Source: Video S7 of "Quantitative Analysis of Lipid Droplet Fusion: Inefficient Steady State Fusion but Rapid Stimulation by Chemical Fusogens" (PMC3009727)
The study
The authors use live imaging of cultured fibroblasts and adipocytes to ask whether, and under what conditions, neighbouring lipid droplets fuse, and how droplet surface and shape behave over time. Lipid droplets are neutral lipid stores bounded by a phospholipid monolayer.

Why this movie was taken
It is a close view of droplets in a 3T3-L1 adipocyte (mouse cell line) treated with 50 µM SR 59230A, a β3-adrenergic receptor antagonist. The cell expresses perilipin A-YFP, a marker of the droplet surface; the lipid core is not labelled. One fluorescence panel, apparently shown with inverted contrast, so that dark means more YFP; probably a single focal plane. One frame per 10 s, 96 frames; the printed clock runs from 0 to 15 min. No scale is given for this movie; large droplets in these cells are typically 5-10 µm across. Whether 0 min is the moment of drug addition is not stated.

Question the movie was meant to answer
Do the surfaces, shapes and contacts of neighbouring droplets change during treatment, and if so how and how fast?

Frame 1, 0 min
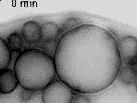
This is the edge of a 3T3-L1 adipocyte packed with lipid droplets, each a core of neutral lipid (mostly triacylglycerol) enclosed by a single phospholipid monolayer. Perilipin A binds that monolayer and restrains lipases; in adipocytes generally, β-adrenergic signalling through PKA phosphorylates it and opens the store to lipolysis. Surface tension keeps droplets round, while phospholipids and coat proteins stabilise touching droplets against merging. The experiment asks whether that stability holds under SR 59230A. Because 50 µM is far above the dose usually needed to block the receptor, any effect could also come from the amphiphilic drug acting on the monolayer itself, though that is a guess.

At this point the droplets are separate and nearly spherical, each large one bounded by a thin perilipin rim. The largest droplet presses against its medium-sized neighbour, and perilipin runs unbroken along their contact, so their cores appear not to be joined. The coat is uneven: it is dense on the medium droplet and weaker along the largest droplet's side facing the cell edge, which may reflect real coat density or a tilted surface. Smaller droplets crowd the cytoplasm above the medium one, some blurred because they lie out of focus. Contact is therefore already established, but no fusion is evident.

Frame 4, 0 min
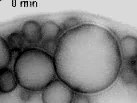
Over these first 30 s the droplets hold their sizes, round shapes, contacts and places, so the monolayers are still resisting coalescence. The perilipin rim between the largest droplet and its medium-sized neighbour stays continuous, and neither droplet swells or shrinks. Surface tension would be expected to round up a joined pair of cores within seconds, so persistent contact with no change of shape argues that no pore has opened between them.

The small droplets near the cell edge and the droplet below the cleft also stay put: none shifts by as much as 1% of the largest droplet's diameter. Crowded cytoplasm and mutual contact probably cage them, so ordinary jostling is very small on this timescale and neighbours are neither being drawn together nor pushed apart. The uneven coat keeps its pattern as well, so any drug effect on the surface is not yet visible.

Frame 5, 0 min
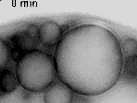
The large droplets remain separate, and nothing in this 10 s step requires a change in the droplets themselves: the whole field alters at once, as if the cell had moved relative to the focal plane. One small droplet near the cell edge blurs while its neighbour sharpens, a dim droplet profile appears beyond the largest droplet, and the perilipin signal above the medium droplet becomes denser and less resolved. Fusion is not a good reading, because the small profiles are still present and the change is not confined to any one contact. Another adipocyte filmed in this study under the same drug makes a similar whole-field jump at about 30 s, so refocusing or a disturbance at drug addition is a reasonable guess, although the movie does not mark addition.

The largest droplet's profile widens by about 2-3% while the medium one narrows. Both coincide with the jump, so a different optical section through the spheres explains them better than lipid passing between the two. Perilipin still marks their contact, and neither droplet bulges toward the other as an open neck would require.

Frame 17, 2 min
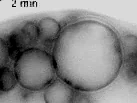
The coat of the largest droplet is changing from a fairly even perilipin shell into a patchy one, the first sign of a surface change during treatment. From about 1 min, perilipin concentrates where this droplet meets its medium-sized neighbour, then in a second patch near the droplet below the cleft. By 2 min the rim between these patches and along the shoulder toward the cell edge is fainter and more diffuse. The medium droplet gains a dense patch facing the cleft, and the small droplet beside the shoulder darkens on its contact side.

The patches persist and strengthen, so perilipin is probably clustering laterally within the monolayer, perhaps because the amphiphilic drug alters lipid packing. Local tilting of a deforming surface could also darken the rim, and refocusing may contribute. Sparsely coated areas might be less protected, but this is a guess: no cores have joined, and the two larger droplets keep their sizes, weakening any case for lipid transfer.

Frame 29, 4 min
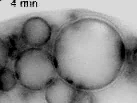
Two small droplets beside the cell edge have fused, the first clear coalescence here. They had sat against each other with a dense perilipin patch between them, keeping separate profiles; within 10 s, just after 4 min, both profiles and the patch were replaced by one round droplet between their former positions. A pore probably opened through the paired monolayers, and surface tension merged the cores too fast to catch a neck. The product is larger than either profile, so a focus change alone is unlikely; it is even somewhat larger than the two would give together, so they had been cut off centre or a hidden neighbour joined too. Its rim is evenly dark, as expected if pooled perilipin spreads over less total surface.

Around 3 min, again within 10 s, the largest droplet gained a dense perilipin cap opposite the medium droplet, widened slightly, and a pale neighbour there disappeared. It probably absorbed that droplet and its coat, though the contact is partly out of view. The largest and medium droplets remain unjoined. Fusion at a perilipin-rich contact weakens my guess that sparse coating marks vulnerable sites.

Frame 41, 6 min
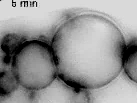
Coalescence is now spreading through this cluster, with larger droplets taking up smaller neighbours and keeping their coat as a dense cap. Soon after 5 min the droplet below the cleft vanished within 10 s, a thick perilipin band appeared on the largest droplet where they had touched, and the largest droplet gained roughly 12% in volume if near-spherical. Just before 6 min the droplet formed by the earlier fusion vanished as quickly, and the medium droplet gained a heavy cap facing its former site and lengthened in that direction. Its growth roughly matches the lost volume, favouring fusion over defocus. Lipid transfer through intact monolayers at CIDEC contacts takes minutes to hours in other cells [PMC9989828], so steps this abrupt favour an open pore.

Higher internal pressure in the smaller droplet probably drives its core into the larger one. The merged core needs less surface, so monolayer and perilipin become crowded at the entry site. The caps outlast the fusions, suggesting slow redistribution. Lateral clustering, proposed at 2 min, now looks less likely than coat delivered by fusion, at least for the dense caps.

A strongly coated droplet also appears beyond the largest one, probably from fusion partly out of view. The largest and medium droplets remain separate.

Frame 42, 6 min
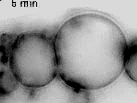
The medium droplet has gained lipid again in a single 10 s step, and its heavy perilipin cap has broken up with it. After holding its size since the last fusion, it advances its crown toward the cell edge, growing about 12% taller and 8% wider, which is roughly 30% more volume if it is rounded in depth. The thick cap splits into flanking patches with a thinner coat between them, and the rim on the opposite side sharpens, as if some perilipin had spread around the surface. Sudden stretching of the crowded monolayer probably disperses the coat. Another droplet probably fused at the crown: the small profile abutting it is gone, and the one beside it is reduced and blurred. The growth looks too large for those profiles alone, so a donor out of plane, or a shift of the droplet in depth, may contribute.

My earlier suggestion that caps redistribute slowly needs qualifying: this one held for about 50 s and then reorganised within 10 s, while the largest droplet's two caps persist. The largest droplet yields slightly along the contact, but a perilipin boundary remains and neither droplet collapses into the other, so the two are still unjoined.

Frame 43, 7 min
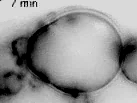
The largest and medium droplets have now fused within 10 s, ending a contact that held for more than six minutes. The boundary is gone and one continuous lumen spans both sites. A thinly coated stretch of that contact beside the cleft had been visible for a minute or more without the droplets joining, so sparse coat there was not itself an open pore, although the pore may have formed at it.

The medium droplet's core has been drawn into the larger one, and its far side has retracted toward it. The merged profile is larger than the two would give as pooled spheres, by about a fifth in volume, so they may have been flattened in the thin cell, the medium one may have been cut off centre, or a hidden donor joined. The thick perilipin cap now covering the retracted side is probably the medium droplet's former coat, compressed as the merged core needed less surface. The product is still egg-shaped, perhaps because the crowded monolayer resists rounding, or because neighbours constrain it. Both older caps persist. A small, heavily coated droplet beside the new cap occupies vacated space; it probably moved in, though a pinched-off remnant is possible.

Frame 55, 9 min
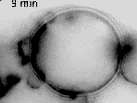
The newly merged droplet is rounding up: its long axis shortens by about 8% while it broadens across, as expected if surface tension is relaxing the egg shape at nearly constant volume. Most of the change comes in the first 20-40 s, then slows toward a near-circular profile by 9 min. Liquid lipid alone should round in well under a second, so something resists; the crowded monolayer and packed neighbours remain the likeliest brakes. The former medium droplet's cap stays thick and sharp-edged on the retreating side, so this perilipin is not mixing freely around the surface, unlike the cap that broke up at 6 min.

Nearby, a small ringed droplet lost its pale core within 10 s, leaving a solid perilipin mass. It probably emptied into a neighbour partly out of view, though defocus is possible. A weakly coated droplet became clear beside the cap, perhaps moving into vacated space. The small coated droplet follows the cap but narrows, still unfused, and the droplet at the opposite end also remains separate.

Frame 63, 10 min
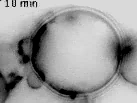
The large merged droplet has settled: its near-circular outline and size hold, so surface tension has little shape left to relax, and no further neighbour is visibly absorbed into it. Its three perilipin caps stay in place even after rounding has nearly stopped, so they are not simply held there by the continuing shape change. Crowded perilipin probably forms a cohesive, slow-mixing patch, or exchange with the thinner coat is limited.

The main change is in the solid perilipin mass left by the small droplet that lost its core. Within 10 s it opens into a narrow band and a separate clump, with a paler droplet-like area beside it, then stays steady. The coat may have spread along a neighbour's surface after fusion. A general refocus is unlikely, because the large droplet and the weakly coated one beside it keep their outlines through the same step, but local movement in depth could look similar.

The small coated droplet and the weakly coated one still abut the large droplet without fusing, showing that contact alone is not enough, whether coat is dense or sparse.

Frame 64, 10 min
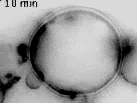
The small coated droplet beside the large droplet's thick cap has lost its pale core and become a solid, two-lobed perilipin mass. It has probably emptied into the large droplet, which would end its long contact, and its surface has crumpled into excess coat. Here the coat remains mostly as a clump outside the large droplet's rim rather than joining its cap, so fusion is not certain; collapse, or rotation that turns its coated side into focus, could look similar.

The large droplet also widens slightly across this contact axis, and both the weakly coated droplet and the perilipin band beyond it sit a little farther out. That favours a real gain or deformation over defocus, but the small core held far too little lipid to explain it; another donor out of plane may contribute. "Settled" in my last note was therefore too firm. The large droplet's caps persist, and the weakly coated droplet remains separate.

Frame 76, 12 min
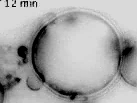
No new fusion is visible, and the large droplet holds its shape. Its lumen keeps the same boundary for about 2 min, so rounding is essentially over and the small gain in my last note has not been reversed. What changes is the thick perilipin cap: its outer margin draws in by about 2% of the droplet's diameter while its inner margin stays where it was, so the cap becomes a thinner band. The coat may be compacting, but overall dimming also narrows a saturated band, so a loss of perilipin need not be assumed.

The two-lobed perilipin mass stays behind as the cap's margin withdraws, and a clear gap opens between them. Its coat is therefore probably not continuous with the large droplet's monolayer, which weakens my suggestion that it emptied into that droplet. Its main lobe becomes a compact ball with a thin tail, as if the excess coat is condensing or changing orientation.

The weakly coated droplet looks less flattened against its large neighbour but remains separate. The cap on the opposite side fades somewhat.

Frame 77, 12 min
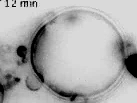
The large droplet has probably absorbed the lipid core of the neighbour on its side opposite the thick cap, after a contact that had lasted many minutes. Within 10 s, that neighbour's thin-rimmed pale profile is replaced by a solid perilipin mass tapering to a point on the large droplet, while the large droplet grows by about 5% in both width and height, most on the side facing the donor. If it stays near-spherical, that is roughly a seventh more volume, plausible for a donor of this size, though part of it is out of view. Higher pressure in the smaller droplet would drive its lipid across, leaving its coat crumpled outside.

Most of this coat has not joined the large droplet's rim; its existing caps stay put. The two-lobed mass may have formed the same way, so I discounted emptying too readily in my last note. A heavily coated droplet moving in could look similar, but would not explain the growth. The weakly coated droplet is pushed slightly outward, still unfused.

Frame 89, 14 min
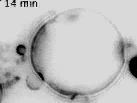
Fusion has paused: the large droplet keeps its size for about 2 min, and the weakly coated droplet still sits flattened against it, unfused. The main event comes early, when the solid perilipin mass opposite the thick cap loses its tapered point, rounds off and withdraws, leaving a gap within about 20 s that then widens only slightly. A thin coat or lipid bridge probably broke and recoiled, though simple loss of adhesion would look similar. Little of its coat visibly passed to the large droplet.

Perilipin-YFP dims across rims, caps and cytoplasm together. This continues a gradual decline that the thin rims and cytoplasm have shown for most of the movie; the caps seem to join only now because they were too dense to register it before. Photobleaching explains this better than coat loss or lipolysis, since no droplet shrinks. The solid mass stays darkest, as expected if most of a droplet's coat is condensed there, followed by a dense patch beside the weakly coated droplet.

As the signal fades, the two-lobed mass's main lobe shows a paler centre inside a ring. It may be a small droplet whose core was hidden by saturated signal, so my readings of "solid" masses as emptied coats are less secure.

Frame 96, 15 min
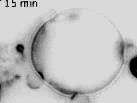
The small ringed droplet beside the thick cap, main lobe of the two-lobed mass, has probably lost its lipid core. Its ring and pale centre hold for about 10 s, then within another 10 s or so become a compact perilipin ball, roughly a fifth narrower, with a faint tail, and stay that way. This suggests its coat condensed as lipid left, so my 10 min reading that it had already emptied was probably premature. Lipolysis should be too slow for this. Fusion with a droplet out of plane is plausible, but rotation or movement in depth could also hide the core; nearby outlines stay equally sharp, arguing against a general refocus.

The large droplet is unchanged, though a core this small would add only about a thousandth of its volume, and a gap separates them in this plane. Its caps persist, and the weakly coated droplet stays flattened against it, unfused. Over the 15 min, droplets have coalesced in abrupt, separate steps while perilipin patches outlast the mergers; without an untreated comparison here, the drug's role remains unproven.

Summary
Each droplet's phospholipid monolayer normally keeps its lipid core separate from its neighbours' even in contact, while surface tension favours merging. In this adipocyte, that stability failed repeatedly. At 0 min the droplets are nearly round, with mostly thin perilipin rims. From about 1-2 min perilipin became patchy, especially at contacts. Near 3 min the largest droplet probably absorbed a neighbour; near 4 min two small droplets fused. Between 5 and 6 min, larger droplets took up smaller ones, gaining dense caps. By 7 min the medium and largest droplets had merged after more than six minutes in contact.

Their egg-shaped product rounded by 9 min, fastest in the first 20-40 s, while its caps stayed in place. Crowded coat left by lost surface area is the likeliest explanation. A further droplet was probably absorbed near 12 min. Fusion then mostly paused. Dimming that runs through most of the movie, plainest at the end, is probably photobleaching. One small droplet probably lost its core near 15 min.

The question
The movie answers clearly that surfaces, shapes and contacts change, but only partly how. Comparing 0 and 4 min shows rims becoming patchy over minutes and two small droplets replaced by one. Between 4 and 7 min, separate large droplets become one, with a heavy cap over the former medium droplet's side. Each clear fusion falls between two successive frames, so it took 10 s or less and pore opening is missed; rounding of the large product took up to two minutes. The 12 and 15 min frames show lasting caps and a small droplet still unfused. The abrupt whole-field change before 1 min is best read as a change of focus. A single plane leaves several donors uncertain. A second treated adipocyte in this study also shows patchy coats and large fused droplets by about 4 min, but without an untreated cell the movie cannot show that the drug, or β3-receptor blockade, caused fusion.

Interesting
1. Perilipin caps outlast fusion and rounding by minutes, although one broke up within 10 s near 6 min as its droplet suddenly grew. Crowded coat may form a cohesive, slow-mixing domain. Persistence is clear; the cause is uncertain. Photobleaching one cap and measuring recovery, alongside a monolayer lipid dye, would separate slow protein from slow lipid.

2. The largest droplet's profile widens by about 35% from 0 to 15 min, implying more than twice the volume if both sections are equatorial. Growth comes in steps, and the merged droplet at 7 min already exceeds its two pooled parents by about a fifth. The neighbours visible at 0 min seem too small to supply this, so hidden donors, flattened droplets or a changed section are likely. Confidence is moderate; fast z-stacks with a neutral-lipid dye would balance the volumes.

3. Contact does not predict fusion: the medium and largest droplets waited over six minutes, while the weakly coated droplet remained separate to the end. Local monolayer composition may set the delay. This is a guess; comparing contact lifetimes across perilipin levels, drug doses and β3-receptor-deficient cells would test it.

